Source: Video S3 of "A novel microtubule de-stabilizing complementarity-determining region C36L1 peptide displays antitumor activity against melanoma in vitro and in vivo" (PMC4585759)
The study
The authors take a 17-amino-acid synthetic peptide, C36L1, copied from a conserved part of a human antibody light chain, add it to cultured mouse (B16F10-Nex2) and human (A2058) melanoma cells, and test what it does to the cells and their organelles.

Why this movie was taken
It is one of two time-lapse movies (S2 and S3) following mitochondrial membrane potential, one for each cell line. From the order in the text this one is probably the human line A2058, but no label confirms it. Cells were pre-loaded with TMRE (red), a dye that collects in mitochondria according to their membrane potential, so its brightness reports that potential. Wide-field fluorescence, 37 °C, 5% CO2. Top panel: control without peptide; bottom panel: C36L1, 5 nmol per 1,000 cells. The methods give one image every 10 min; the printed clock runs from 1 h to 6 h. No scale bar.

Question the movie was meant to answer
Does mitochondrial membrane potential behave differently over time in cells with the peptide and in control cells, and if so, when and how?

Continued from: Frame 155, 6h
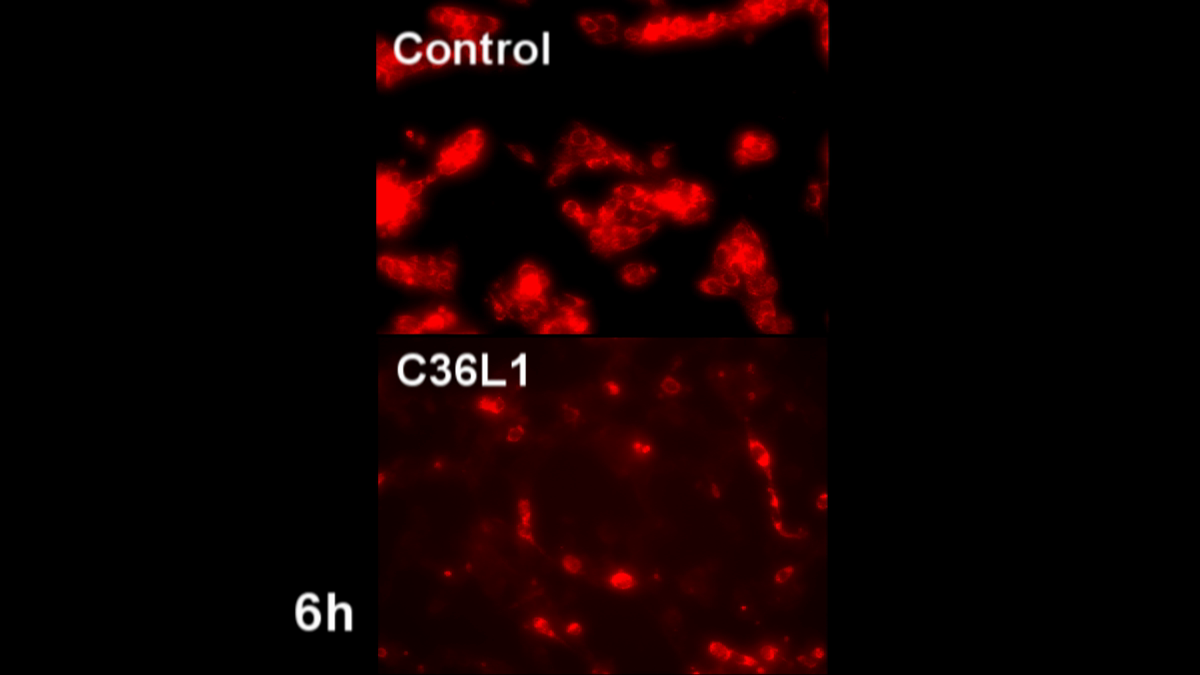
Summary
The respiratory chain of these melanoma cells charges the inner mitochondrial membrane, and TMRE accumulates in the matrix according to that charge. During clock 1 h, mitochondria with and without C36L1 form TMRE-bright perinuclear rings. Both populations brighten and draw into groups, so neither change is specific to the peptide; treated cells then gain slightly more TMRE after controls level off, but haze, stacking and display scaling could contribute.

From the turn of 1 h to 2 h many treated cells lose TMRE one at a time, some within two or three images, beside neighbours that stay bright. During the same 2 h images treated cells nearly stop moving, including cells that still hold TMRE. By 3 h most of the population, including its large aggregate, has dimmed to ghosts or haze. From 4 to 6 h a minority keeps its dye, single cells still fail, and no ghost visibly refills.

Control cells stay bright through 6 h, dimming only slightly at the end, while they contract, fuse, thin their bridges and rearrange their aggregates. Probably each treated cell crosses a failure threshold at its own time, but the movie does not show what pushes it there.

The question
Yes: the populations behave differently, and for the difference itself the movie answers clearly. The 1 h frames show bright mitochondria in both; loss begins around the start of 2 h; the 3 h frames show widespread loss with C36L1 beside bright controls; and the 5 h and 6 h frames show a low plateau with slow further loss. The companion movie S2 shows the same direction: treated cells first brighten, then lose most of their signal from about 3 h, while its controls keep brightening.

The answer is partial on mechanism. TMRE loss fits mitochondrial depolarisation, but plasma-membrane depolarisation, rupture or detachment would also remove signal. Saturation hides changes within control clumps, brightness between panels may not be comparable, and this is one field per condition. About ten distinct images fall in each clock hour, nearer one per 6 min than the stated 10 min, so absolute times are uncertain. The cell line is also unconfirmed.

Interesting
First, neighbouring treated cells fail at different times, sometimes abruptly, which suggests a threshold set by peptide uptake, calcium load or apoptotic priming. I am confident of the staggering, moderately of the threshold. Single-cell tracking with labelled peptide, a calcium reporter and a plasma-membrane integrity dye, with cyclosporin A or BAX/BAK loss, would test it.

Second, treated cells first move and aggregate like controls, then nearly stop during 2 h, as TMRE loss spreads, and cells that are still charged stop too. Each cell's own depolarisation is therefore unlikely to be the whole cause. A later paper describes C36L1 as depolymerising microtubules at low concentrations and killing cells at high ones (PMC5974174), so cytoskeletal damage is a candidate, with ATP shortage or death as others. I am confident of the arrest and its timing, unsure of its cause. Tubulin, actin and ATP reporters alongside TMRE would show the order.

Third, a minority keeps TMRE, including a long cell with a beaded process. These cells could be resistant, late to fail, or partly dead remnants with bound dye; the beads may be clustered or fragmented mitochondria. I am unsure which. FCCP, a viability dye, a potential-independent mitochondrial marker and regrowth after peptide washout would separate these.

